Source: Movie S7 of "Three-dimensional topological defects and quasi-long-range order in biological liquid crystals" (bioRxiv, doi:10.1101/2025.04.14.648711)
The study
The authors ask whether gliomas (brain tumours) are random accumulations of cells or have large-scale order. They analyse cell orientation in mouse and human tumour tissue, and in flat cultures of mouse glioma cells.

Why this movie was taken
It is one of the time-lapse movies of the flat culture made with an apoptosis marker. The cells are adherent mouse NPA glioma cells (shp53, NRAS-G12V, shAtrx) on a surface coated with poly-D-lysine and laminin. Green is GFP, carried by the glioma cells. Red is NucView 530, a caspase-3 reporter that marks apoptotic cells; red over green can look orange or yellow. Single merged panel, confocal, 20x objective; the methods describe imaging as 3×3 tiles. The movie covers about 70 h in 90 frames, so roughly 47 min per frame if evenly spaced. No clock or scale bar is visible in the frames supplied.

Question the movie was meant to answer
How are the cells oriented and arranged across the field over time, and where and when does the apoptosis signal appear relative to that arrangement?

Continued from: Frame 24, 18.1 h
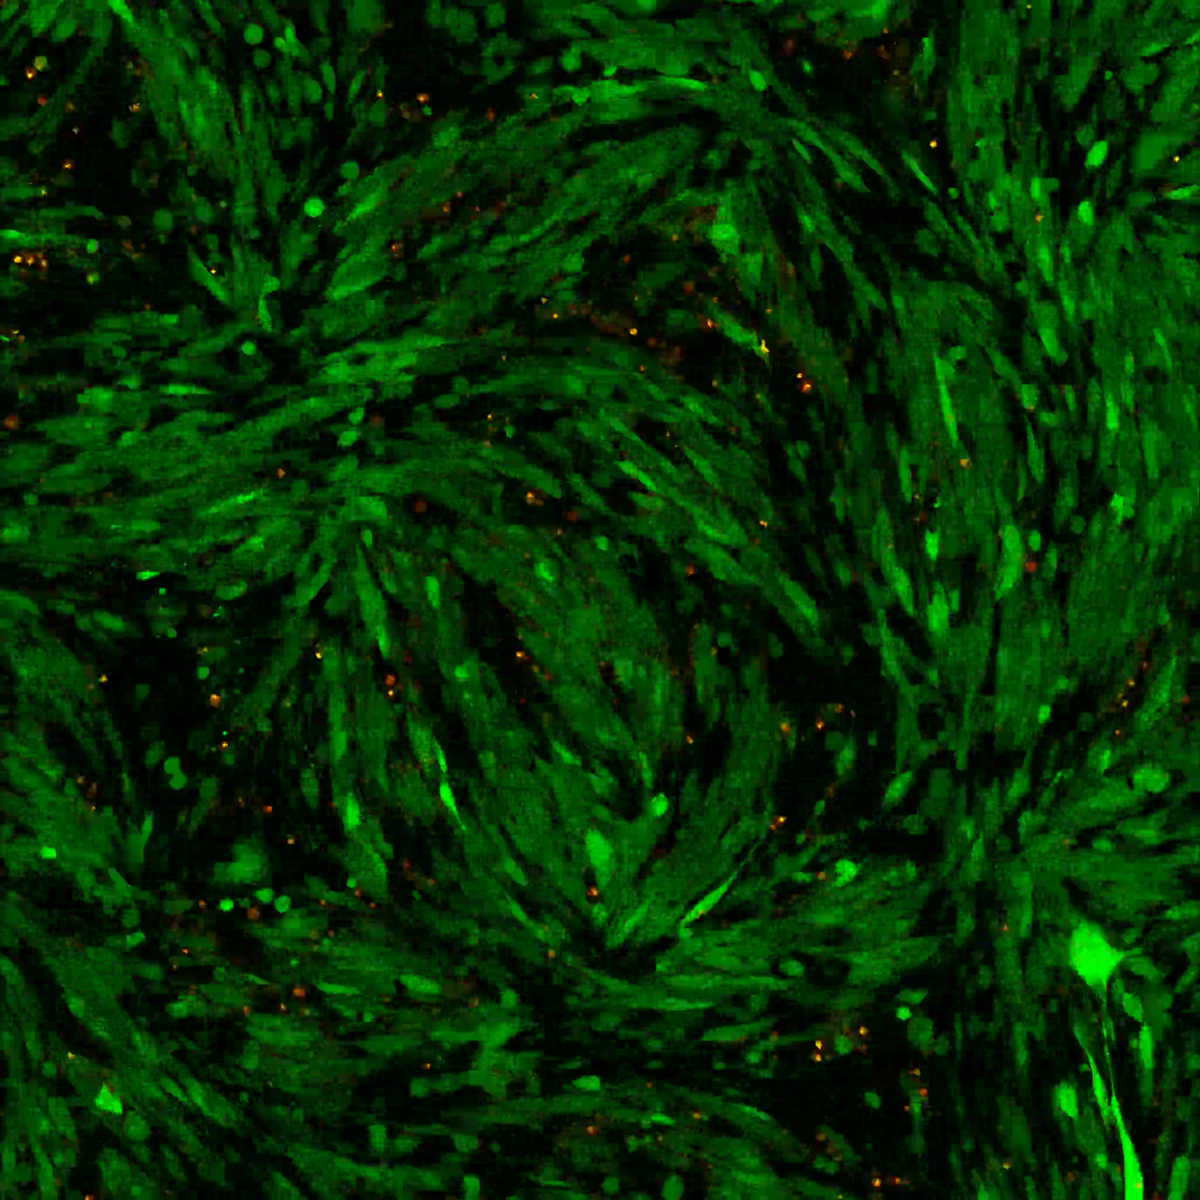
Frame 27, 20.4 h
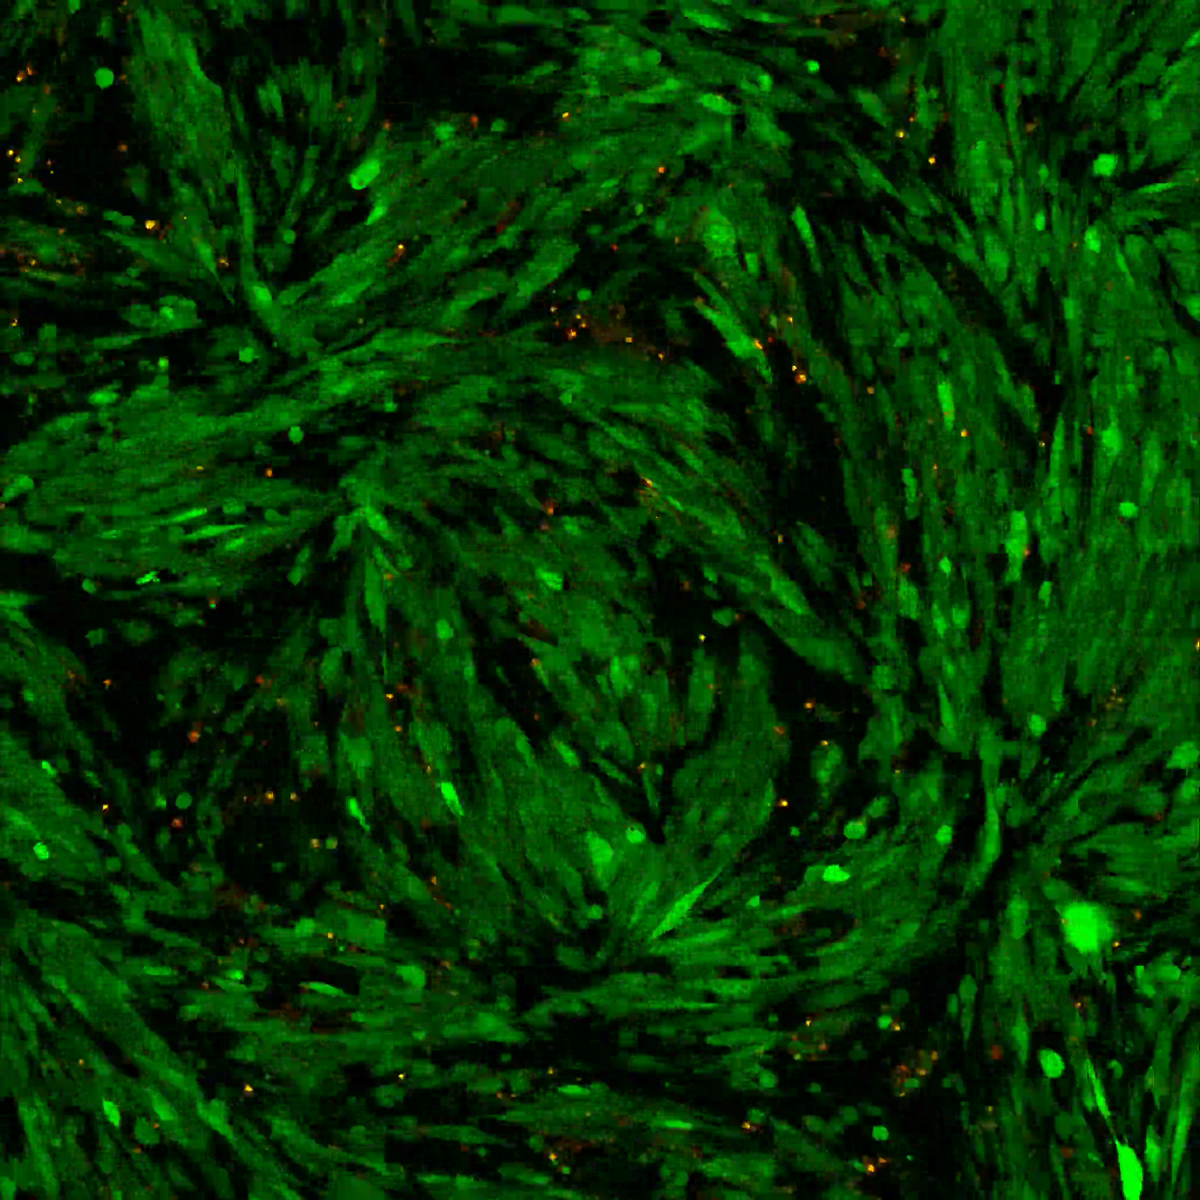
The streams are closing one gap while opening another, and overall they have begun to cover more of the substrate: nearly empty area falls from about 23% to 20%. Cells below the whorl extend into the sparse space beside the fan-like junction and by 20.4 h form a curved band reaching its core, where a long cell lies along the boundary. Probably they migrate in and align with the stream edge. Farther up, the gap between the whorl and the neighbouring vertical stream widens, and a second fan on the whorl's opposite flank sharpens.

The large bright body loses its visible processes by 18.9 h and rounds up, while the distant bright mass shortens separately. This favours release of a tether or two bodies separating over continued two-anchor contraction. Small NucView spots touch its edge at 19.7 h, but its interior stays unlabelled, so they may be debris. A cell in the new band stretches at 18.9 h, then rounds without clear NucView signal.

Overall NucView labelling remains steady, enriched in sparse areas but present throughout the streams, giving no sign of an apoptotic wave.

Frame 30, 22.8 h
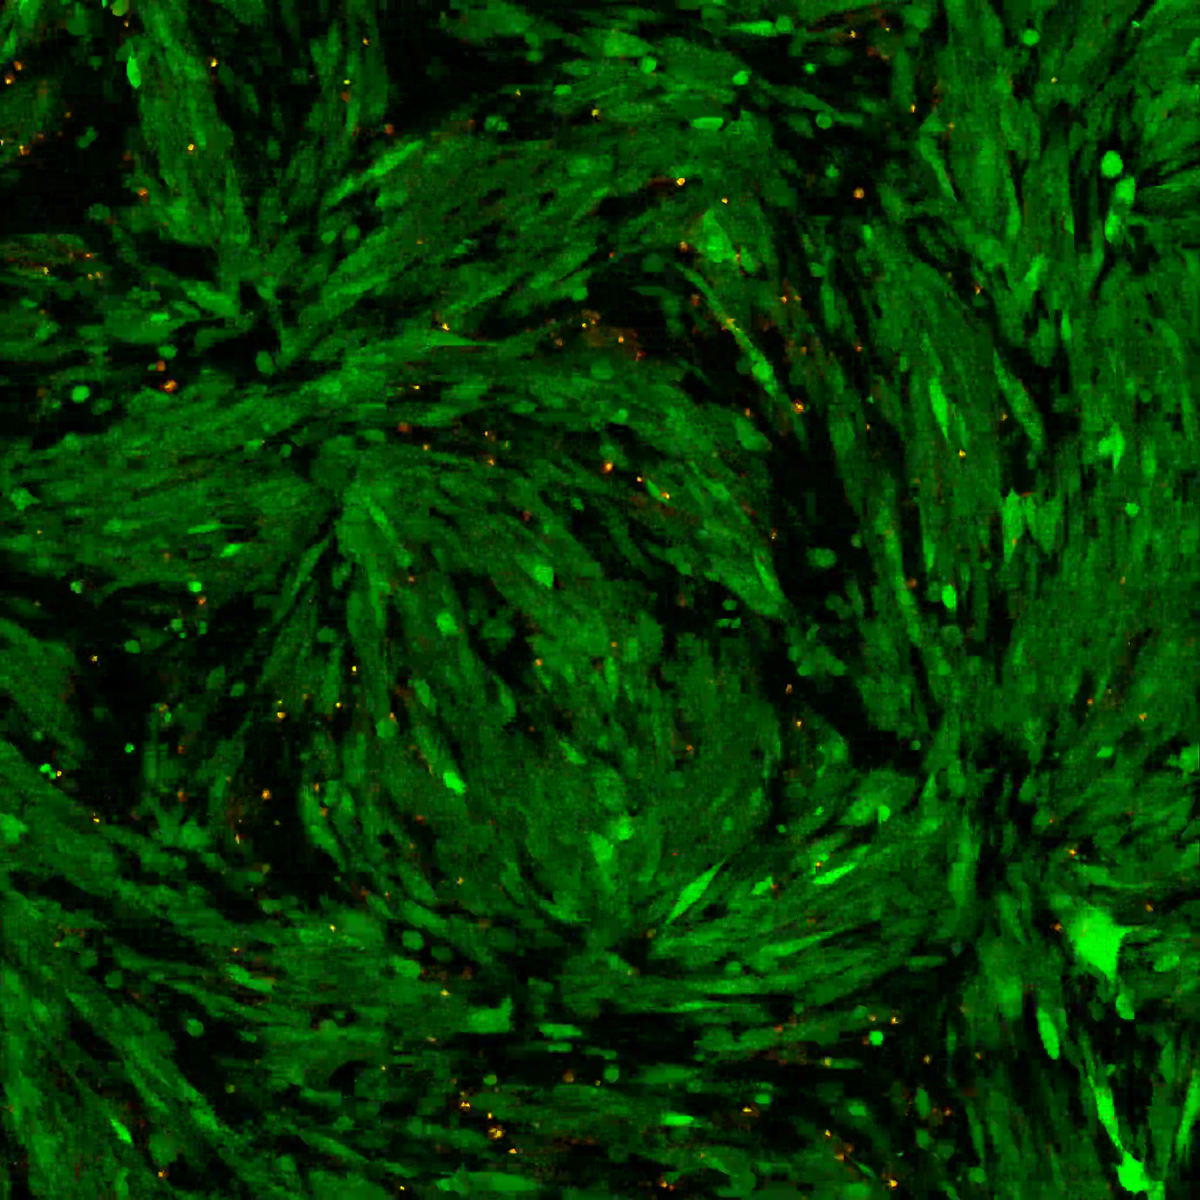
Rounded cells here are re-adhering rather than dying. The large bright body, round at 20.4 h, draws out a taper by 21.2 h and is angular with several corners by 22.8 h, with no clear NucView signal inside. A rounded cell below it stretches into a spindle by 22.0 h. Renewed adhesion and actin protrusion probably drive both, so rounding alone is a poor sign of apoptosis.

The rounded cell in the curved band gains a NucView spot at its edge at 21.2 h and forms a crescent around it at 22.0 h. By 22.8 h it has elongated along the band, with the spot outside its flank rather than within it. The cell may have probed or begun to wrap apoptotic debris, but completed engulfment isn't shown, and overlap in depth could look similar.

Cells close the clefts inside the lower whorl, making it more continuous. Meanwhile, the cores of both fans loosen while their surrounding cells still point inward, as the junction did before. The junction's dark core contains small rounded cells but little NucView; overall labelling stays steady and scattered, somewhat denser in gaps and stream margins.

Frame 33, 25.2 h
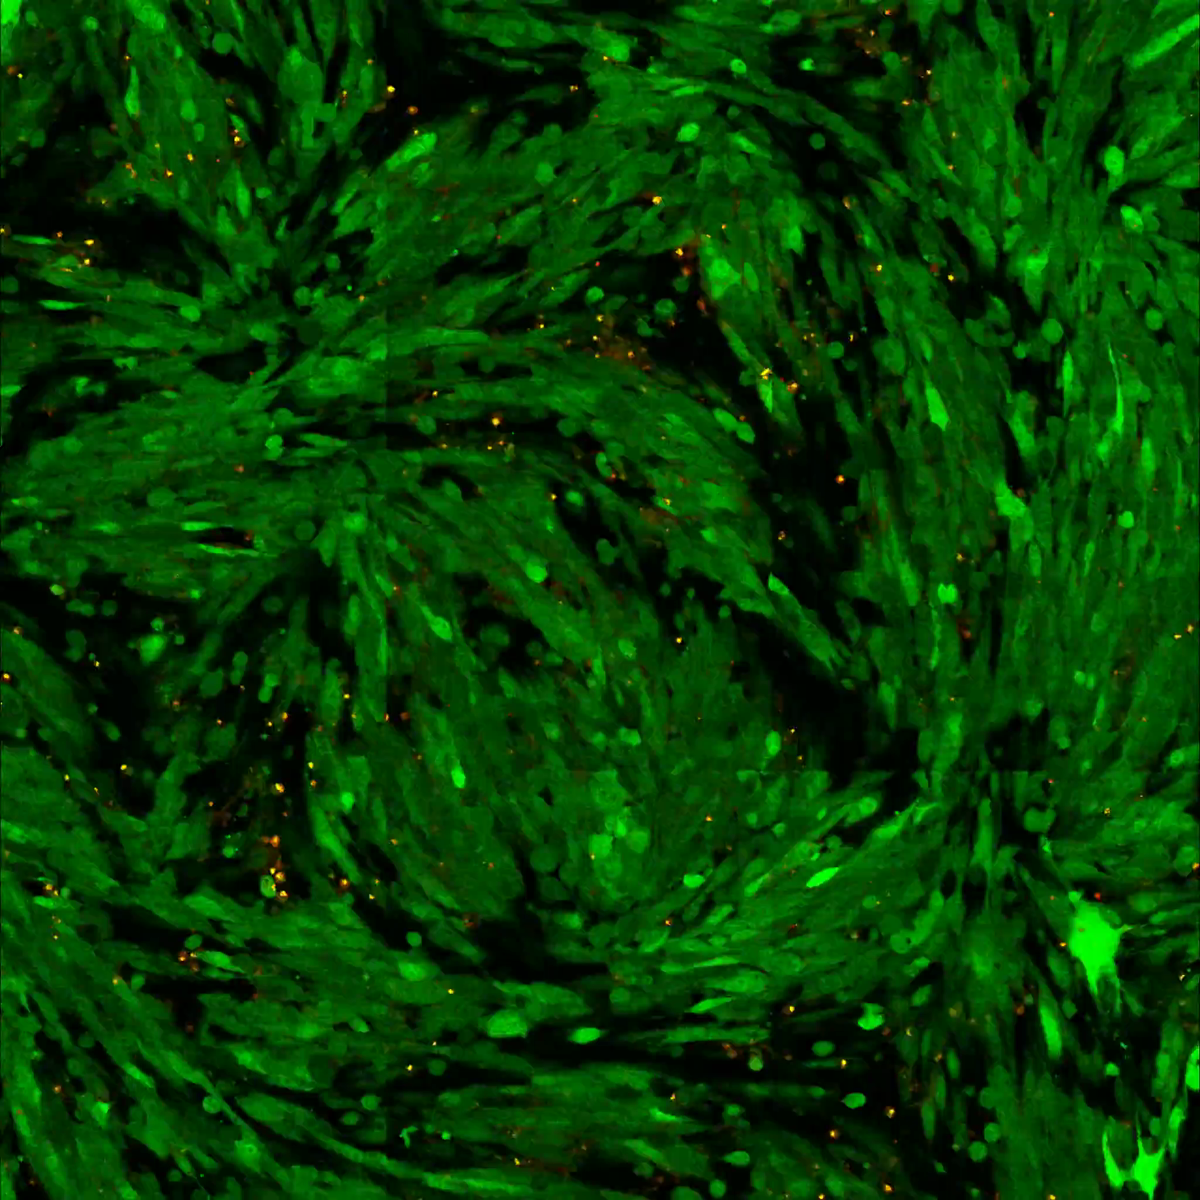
Cells from the arc above the whorl are advancing into the gap beside the vertical stream. A spindle cell reaches into the space by 23.6 h, and by 25.2 h a tongue of parallel cells points toward the fan-like junction, probably crawling with the arc's edge as a guide. The gap persists between this tongue and the whorl.

At the junction, a clearing opens above the core from 23.6 h while elongated cells thread through the core itself, so it is again rearranging rather than dissolving. A tile seam exaggerates the clearing's straight edge.

The large bright body stays put and grows long, branching processes, supporting re-adhesion. NucView spots touch its margin, but its interior remains unlabelled. The distant bright mass loses its strand and forks.

NucView spots gather in the clearing beside the lower whorl, forming a compact cluster by 25.2 h. This suggests local death or collected debris. The sharper final image makes rounded cells and spots easier to see, so a culture-wide rise isn't established.

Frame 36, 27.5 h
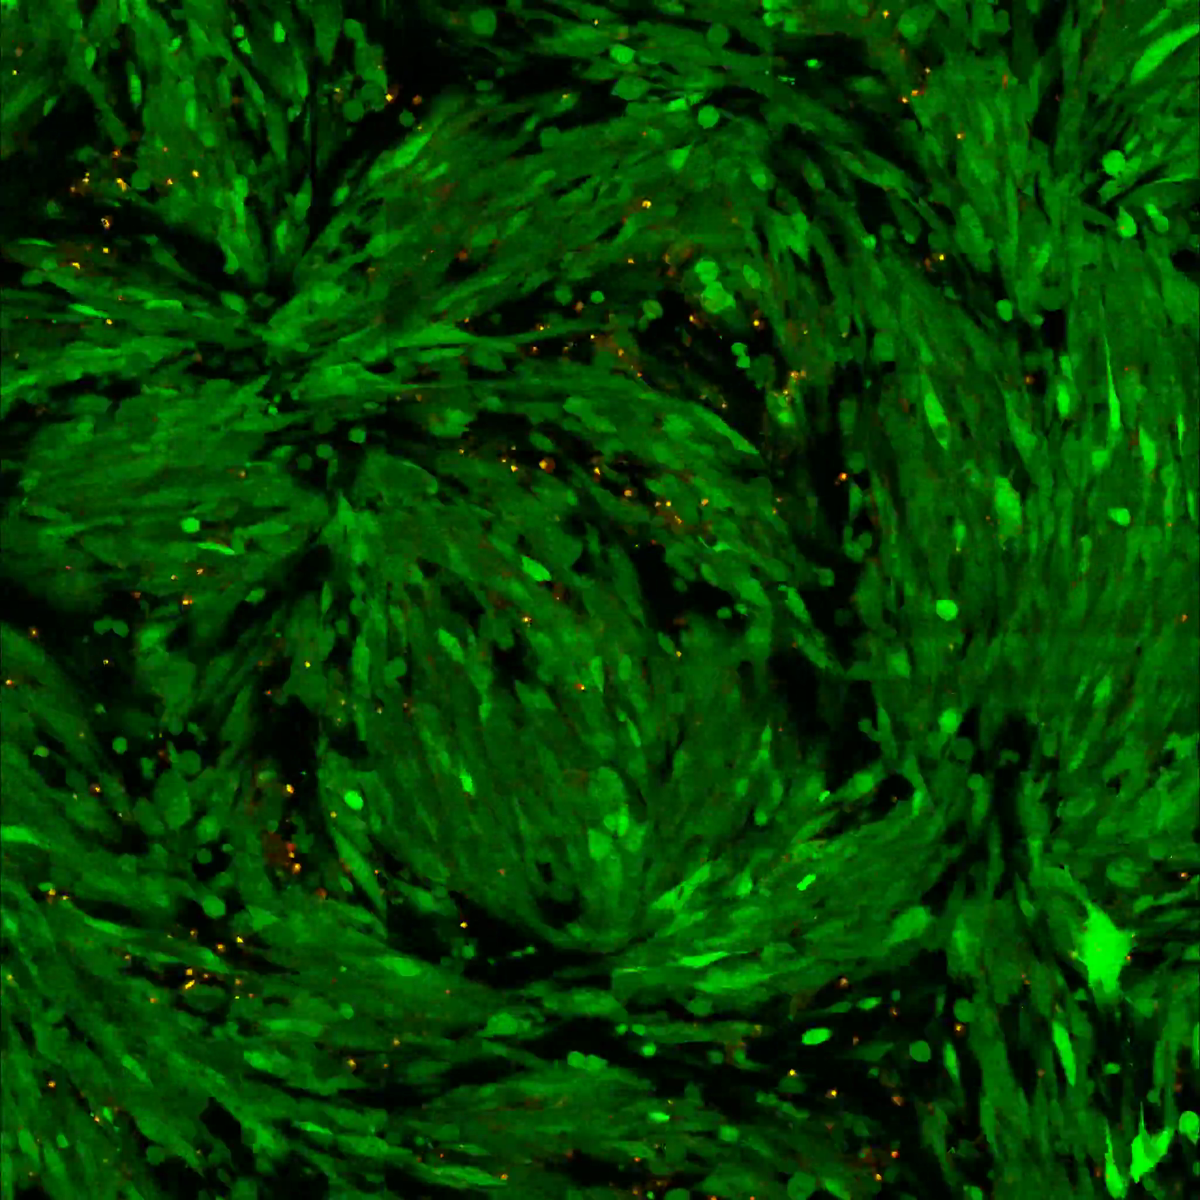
The whorl is reshaping at its lower edge, where its cells taper to a point beside the curved band. Cells have converged at this spot since the start; what changes now is that the convergence sharpens as a dark cleft opens along one side, clearest at 26–27.5 h. Probably the cells turn as they are squeezed between streams of different direction. The large gap between the whorl and the vertical stream narrows, so cells are spreading into it.

At the original junction, the clearing extends downward into a slit through the core by 26.7 h. Cells flanking it stay parallel, so the opening follows the local alignment rather than erasing it. The large bright body extends a longer process toward the core at 26.0 h, then shortens it, consistent with probing.

In the upper gap, a bright cell is a large sphere at 26.7 h, with two touching round bodies there by 27.5 h. The bright object already had two lobes at 26.0 h, so overlapping cells are at least as likely as division.

The NucView cluster beside the whorl becomes more diffuse, while spots now line the whorl's upper cleft. This suggests lingering debris plus local death, without a culture-wide rise.

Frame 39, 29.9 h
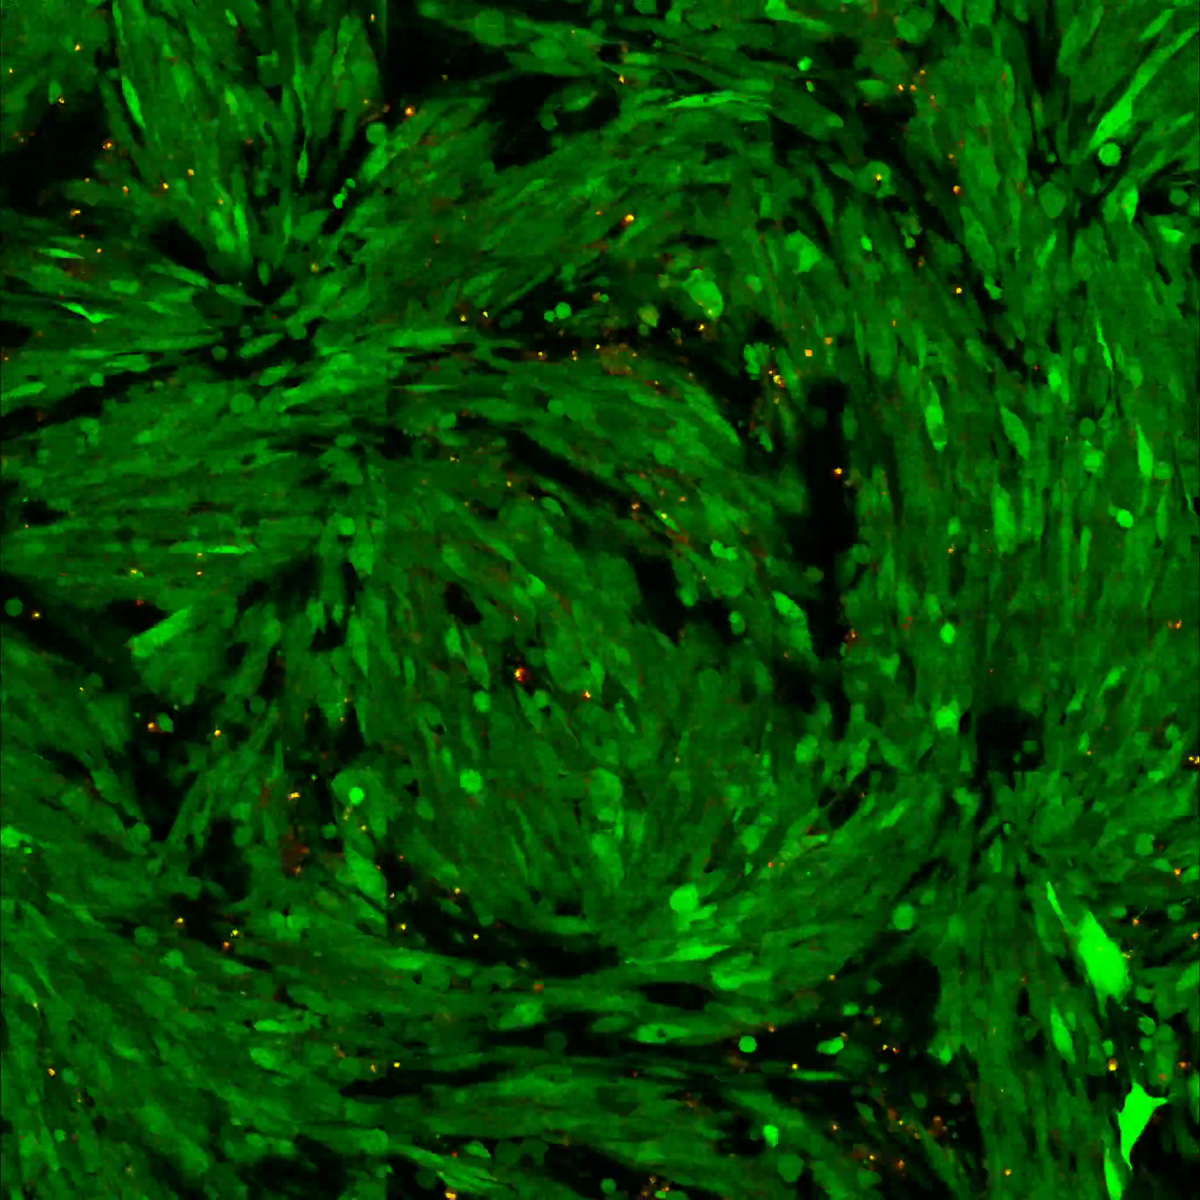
The junction is drawing back into a tight star. The slit through its core fills from below as cells from the vertical stream and curved band converge on it, leaving a compact hole above by 29.1 h (a tile seam sharpens its edges). Beneath it, cells radiate from a small focus at 29.9 h, again suggesting that the surrounding streams rebuild the junction.

The large bright body loses its branched outline and becomes a blade aimed at that focus, extending a long process there at 29.9 h. Probably its protrusions polarise along the local stream. Its interior remains free of NucView. A spindle cell in the curved band rounds by 29.1 h, also without clear signal.

The gap between whorl and vertical stream fills at its lower end but opens farther up. In the upper gap, the paired round bodies give way to an angular mass, so division remains unsupported.

NucView spots thin out along the whorl's upper cleft and the cluster beside the whorl dims, suggesting dispersal or clearance of debris, not a wave of death.

